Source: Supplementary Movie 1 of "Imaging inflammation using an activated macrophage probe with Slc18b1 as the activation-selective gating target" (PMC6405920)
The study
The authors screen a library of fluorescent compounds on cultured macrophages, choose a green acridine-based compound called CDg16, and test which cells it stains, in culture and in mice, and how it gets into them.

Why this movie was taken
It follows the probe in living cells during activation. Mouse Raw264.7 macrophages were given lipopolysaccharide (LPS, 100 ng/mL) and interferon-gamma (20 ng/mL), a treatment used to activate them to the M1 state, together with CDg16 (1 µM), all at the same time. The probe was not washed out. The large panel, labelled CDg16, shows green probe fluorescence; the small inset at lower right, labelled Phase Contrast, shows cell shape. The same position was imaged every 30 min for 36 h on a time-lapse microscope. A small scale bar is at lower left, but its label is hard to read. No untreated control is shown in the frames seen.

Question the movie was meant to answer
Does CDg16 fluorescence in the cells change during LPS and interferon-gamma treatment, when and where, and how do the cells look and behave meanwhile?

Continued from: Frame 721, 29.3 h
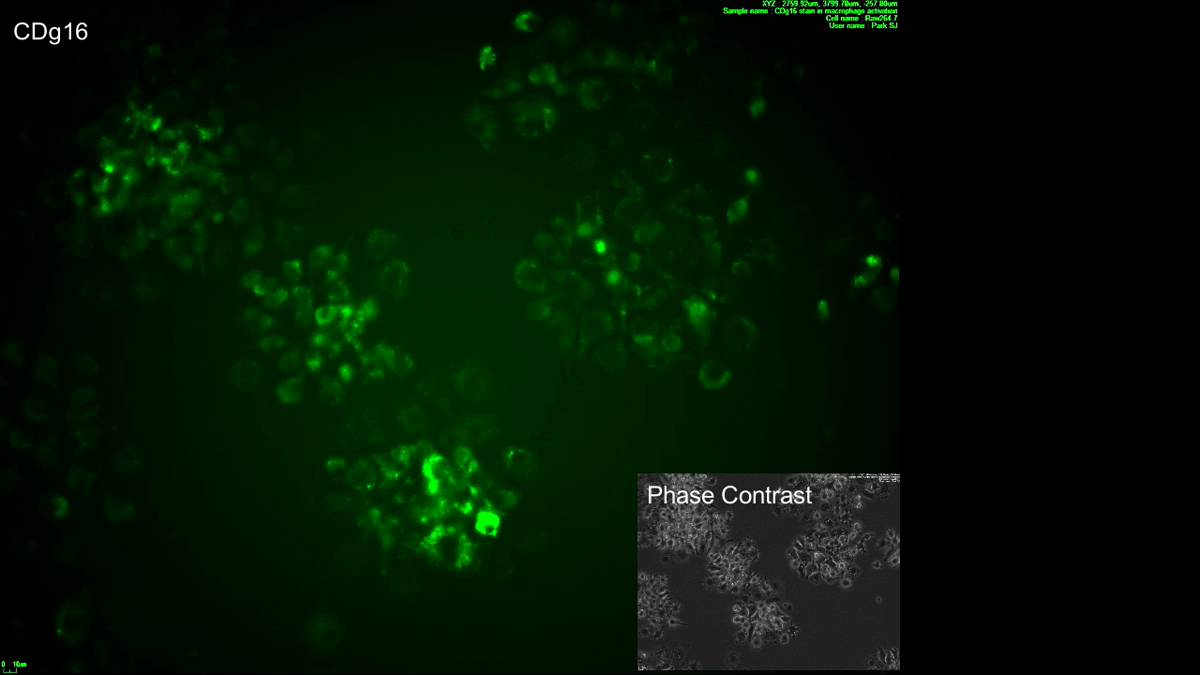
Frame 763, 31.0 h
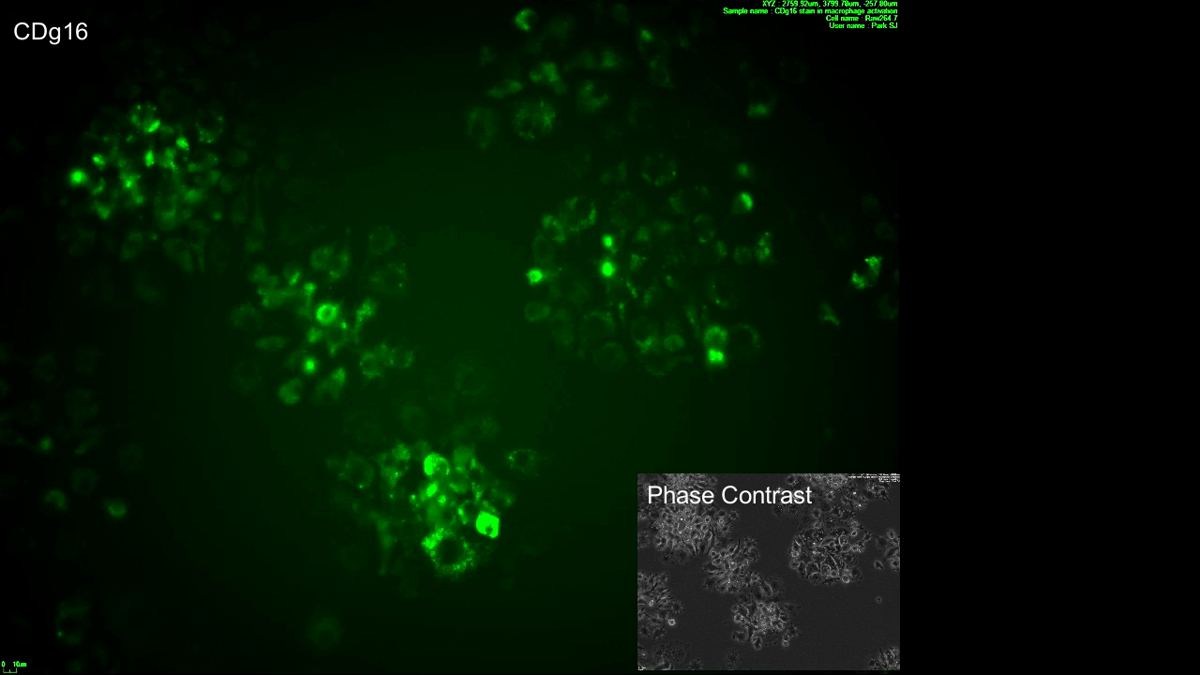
Several macrophages are rounding up and becoming much brighter with CDg16. At the lower margin of the right-hand island, a flat cell with a dim crescent around its dark centre contracts by 29.6 h and is a compact, intense, phase-bright ball by about 30 h. It then moves back toward its neighbour and looks two-lobed at 31.0 h. A crescent-bearing cell at this island's left edge also condenses, more slowly, and a compact body appears at the upper-left island's margin by 30.7 h. Contraction piles dye into a thicker body, but each of these two right-hand cells also at least doubles its total signal, so new uptake, brighter dye or overlap must add to it. A dying cell becoming leaky to the dye would fit; mitotic rounding is possible, but division is not resolved. Signal over the field rises by about an eighth while the area covered by cells is steady.

In the lower island, the ring of vesicle-like points closes again around its dark centre, so its earlier patchiness was reversible. The right-hand body noted as fading does not recover: it flattens into a dim, branched cell, while the newly rounded cell below it becomes intense. The intensely filled cell still keeps its probe.

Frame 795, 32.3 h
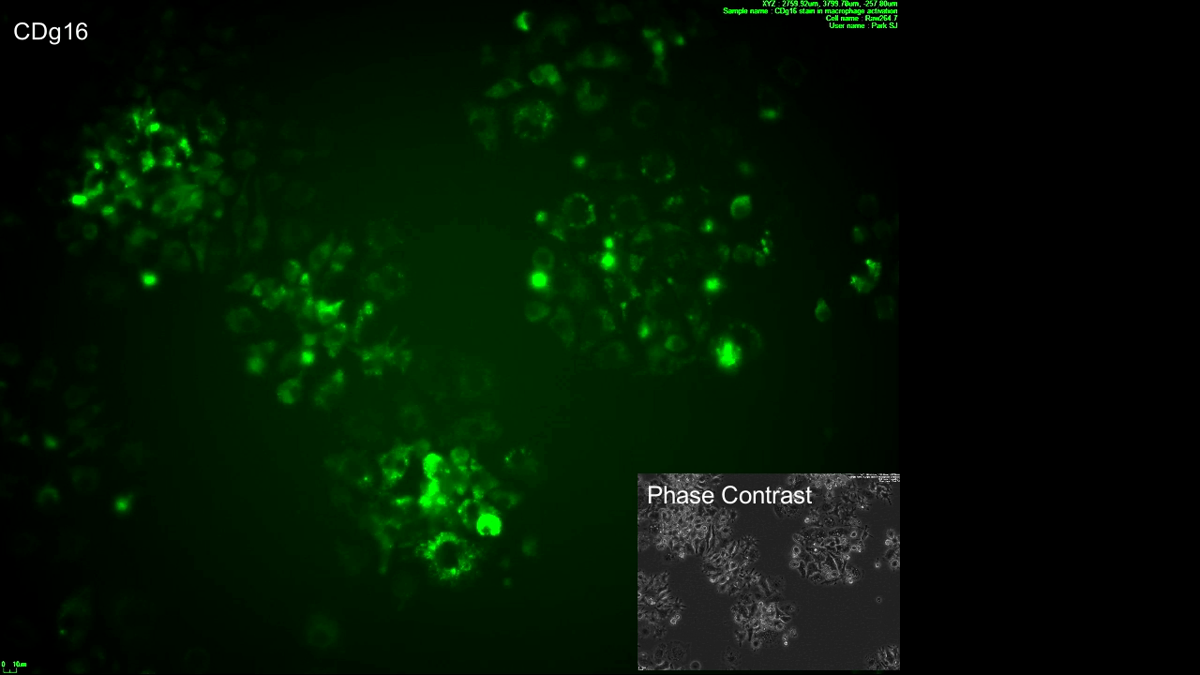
More macrophages are rounding up and becoming intense with CDg16. The condensing cell at the right-hand island's left edge loses its dark centre and swells into a bright ball by 31.5 h. Other compact bodies appear within that island and just below the upper-left one. Thickening alone does not explain this: the ball's total signal keeps rising, to about four times that of the flat cell 3 h earlier, and signal over the field gains about a tenth while the medium is near level. Rising uptake, brighter dye or a cell becoming permeable could add to it, and loss of the dark centre would fit dye reaching the nucleus or thick cytoplasm covering it. Rounding alone is not enough either: a phase-bright cell beside the lower island stays dim.

The two-lobed body does not separate into daughters; by 32.3 h it has merged with its crescent-bearing neighbour into one irregular mass, which weakens the mitosis reading. Engulfment of a dying cell or simple overlap is possible.

In the left central island, a bright ring fills in, then flattens and dims, probably as its cell reshapes. The lower island's ring and intensely filled cell both keep their probe, showing durable retention. Late rounding could reflect activation stress; LPS lowers Raw264.7 viability within a day in other work at a higher dose (PMC6273091), but no control tests this.

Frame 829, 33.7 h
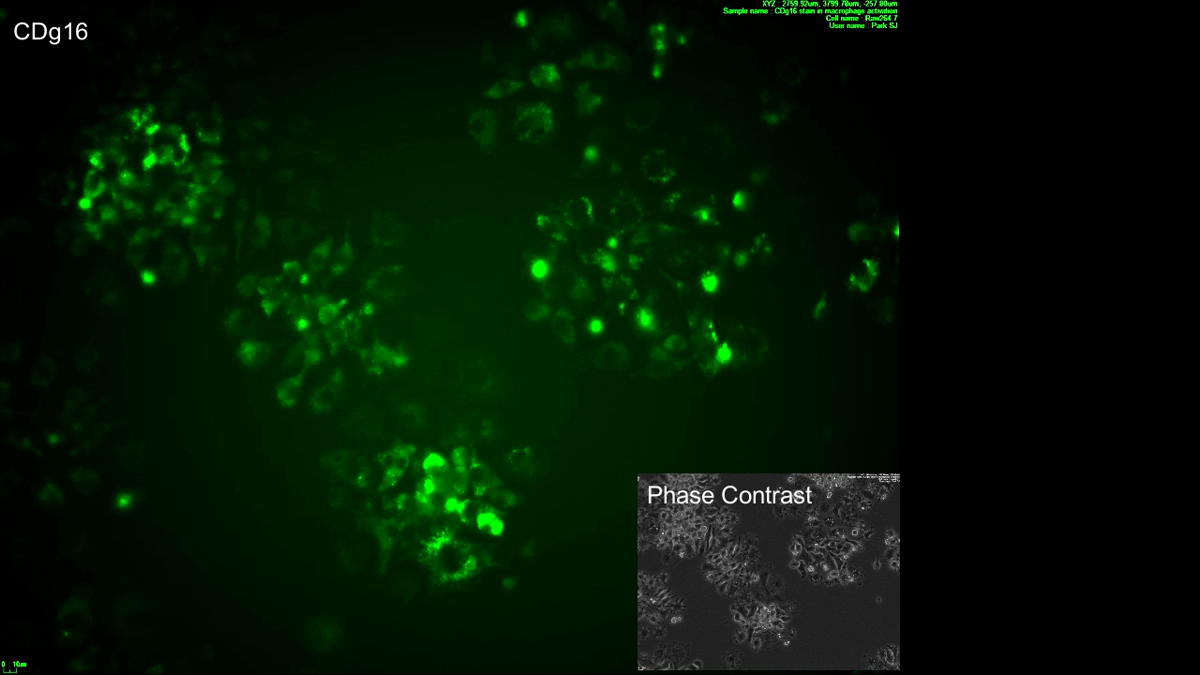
Macrophages keep rounding up and brightening with CDg16, and some now flatten again. In the lower right-hand island, two weakly stained cells condense from about 33.0 h and are intense compact bodies by 33.5 h, with the medium level. Their total signal climbs several-fold in one and about twofold in the other within an hour or so, too much for contraction alone, so uptake, brighter dye or overlap must contribute. One then sends out a short extension by 33.7 h, which suggests a living, moving cell. The reverse occurs nearby, where a compact body loosens by 33.7 h into a dimmer, patchy cell with vesicle-like points. Mitotic rounding or early death remains possible for cells that stay round. The right-hand island as a whole gains about 15%, nearly all of it in its compact bodies.

The irregular mass at this island's margin resolves by 32.8 h into a compact ball beside a point-bearing neighbour, so the earlier apparent merging was probably overlap rather than engulfment.

In the lower island, the intensely filled cell becomes lobed but keeps its probe, while its neighbour's ring of points grows irregular. Retention is durable, but its link to M1 activation remains untested.

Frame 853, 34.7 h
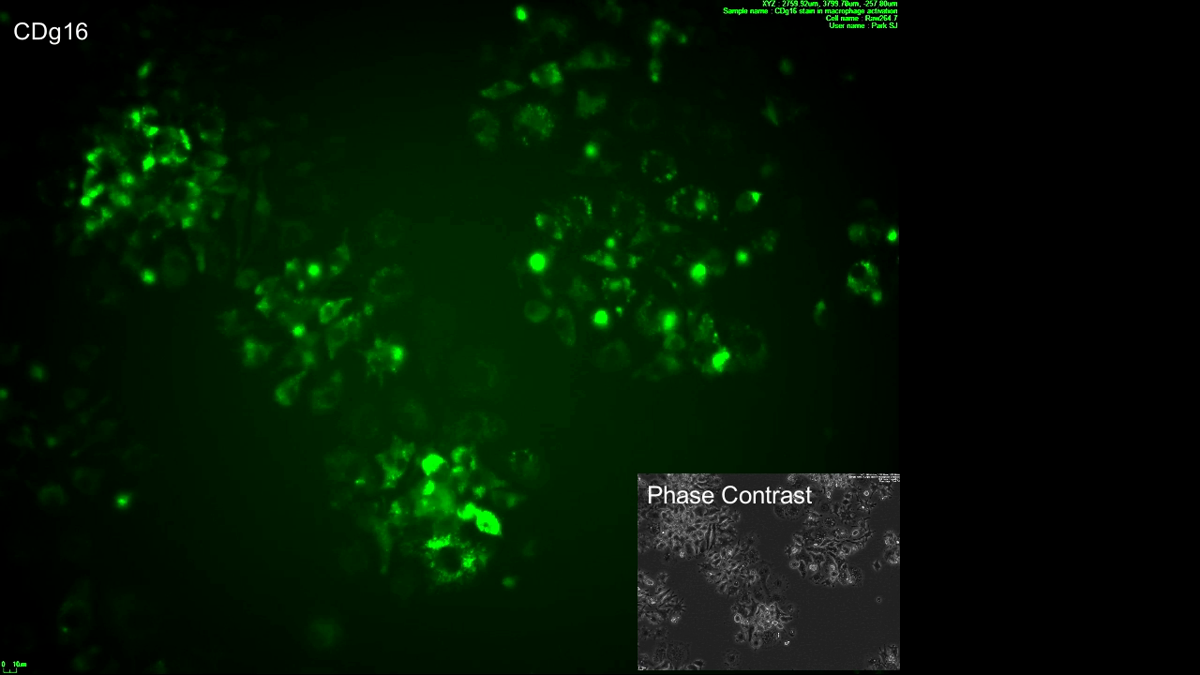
The macrophages are still changing shape and slowly adding CDg16, and the most heavily loaded cell now looks alive. In the lower island, this intensely filled cell rounds up by about 34.0 h, then elongates by 34.7 h against a bright, irregular neighbour, with a small dark area again visible inside. Ten hours of retention followed by reshaping weakens the earlier dying-cell reading, though overlap hides its exact border. Nearby, the vesicle-like points become spread more evenly around their dark centre, with two denser clusters on opposite sides, probably mobile endosomes or lysosomes around the nucleus.

In the right-hand island, the body that had sent out an extension broadens and dims by 34.4 h, then becomes compact again by 34.7 h. Its total signal barely changes meanwhile, so this is reversible flattening rather than dye loss. Its round neighbour stays compact.

The left central island gains two compact bodies but hardly any total signal. Medium brightness is steady and signal over the field creeps up by about 4%, so reshaping dominates this interval, over a small continuing gain.

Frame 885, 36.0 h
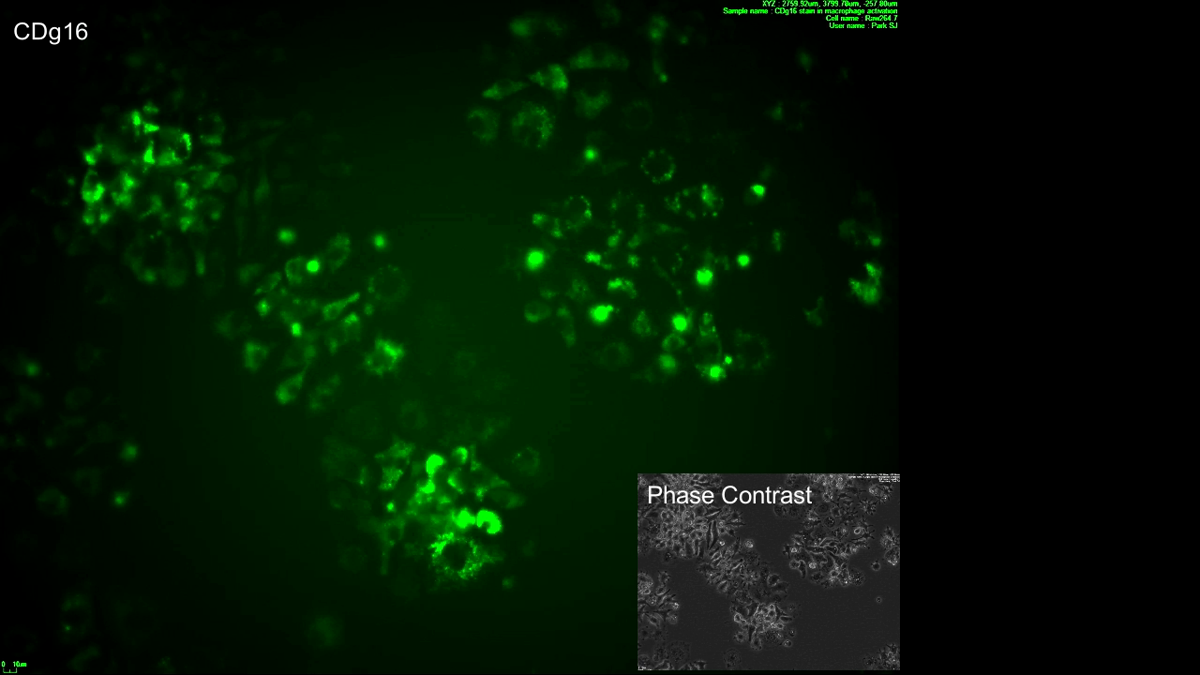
The macrophages end the treatment holding CDg16 durably while still rearranging it. In the lower island, the most heavily loaded cell's small dark area opens by about 35.3 h, leaving a thick crescent by 36.0 h, and its neighbour becomes a compact body. Dye-rich cytoplasm curving around a probe-poor nucleus or large vacuole would explain this. Nearby, the vesicle-like points still ring their dark centre, densest along one edge, with little change in distribution.

At the right-hand island's lower edge, a large bright body gives way by 36.0 h to a smaller spot among scattered points, probably through flattening or partial break-up. Compact bodies appear at the left central island's upper margin, while a lower cell there broadens.

There is no general late surge, but signal is still rising slowly, by about 4% here, mainly in the right-hand and upper-left islands. Since 12.9 h, signal over the field has grown nearly fivefold while the area covered by cells grew about 1.7-fold, so macrophages hold more probe per area, in strong, uneven, mostly perinuclear stores. This fits activation-linked uptake into endosomes or lysosomes, but without a control or organelle marker, slow loading remains possible.

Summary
Raw264.7 macrophages took up CDg16 gradually and stored it unevenly. The first image is almost black, medium included, so it gives no true zero. Faint whole-cell staining was present one image later and rose quickly to about 2 h, then slowly; near 7 to 8 h cells and medium dimmed together, so that pause is partly optical or reflects less probe in the medium. A few intense early spots behaved separately, perhaps as debris or damaged cells. Accumulation resumed from about 11 h and then continued to the end. By 22 h many cells held probe in points and crescents around a dark centre, probably endosomes or lysosomes beside an unstained nucleus. A basic dye could be trapped there by acidity, but transporter entry or endocytosis could also supply it. Meanwhile islands loosened and broadened, and many cells enlarged, flattened or elongated, as M1-treated macrophages often do. From about 30 h some cells rounded into compact bright bodies and some flattened again. Rounding concentrated their dye, but their total signal also rose, so this was not only repackaging. Between 12.9 and 36 h signal over the field grew nearly fivefold while the area covered by cells grew about 1.7-fold and the medium rose only slightly.

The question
The movie answers this partly. It clearly shows CDg16 fluorescence rising within cells during treatment: staining is weak and mostly diffuse at 8.1 h, many cells show points and crescents at 22.2 h, and cells are strong but very uneven at 32.3 and 36.0 h. The signal is mainly cytoplasmic and perinuclear. Phase contrast shows round, compact islands becoming broader, with many spread or elongated cells. The movie cannot show that activation causes the rise, because stimuli and probe were added together and no untreated control is shown. It also does not identify the organelle or entry route. A later paper states that CDg16 stains activated macrophages, M1 and M2 alike, over resting ones through the transporter SLC18B1 (PMC9550770). That fits a slow rise, but would make the signal a mark of activation rather than of the M1 state.

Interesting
First, neighbouring cells in the same medium differ greatly in CDg16. This could reflect unequal activation, transporter level or endocytosis. The difference is certain, its cause is not. Imaging CDg16 with an iNOS or TNF reporter, with and without stimuli, would test it.

Second, some cells become large, with rings of points around wide dark centres. In one ring in the lower island the densest side shifts around the centre between about 26 and 30 h, and the ring later becomes more even. This suggests mobile vesicles around an enlarged nucleus, several nuclei or a vacuole. In other LPS-treated macrophages endo-lysosomes expand (PMC6913987) and cluster near the nucleus (PMC10354229). I am fairly confident of the rearrangement, but not of what the centre is. Nuclear dye, LysoTracker and a microtubule inhibitor would help.

Third, compact bright bodies multiply from about 30 h, and some reopen. Two that could be followed at least doubled their total signal while rounding, one reaching about fourfold, although the display saturates; another kept its total when it briefly flattened. In the right-hand island nearly all the late gain lies in such bodies, while the dimmer cells lose nothing. Rounding alone should not raise the total, so these cells probably take up more dye, become leaky to it as they die, or hold it in a brighter state; overlap could add. I am moderately sure that a real signal gain is involved, but not why. Annexin V, a caspase reporter, a histone marker and volume-corrected confocal imaging would separate these.

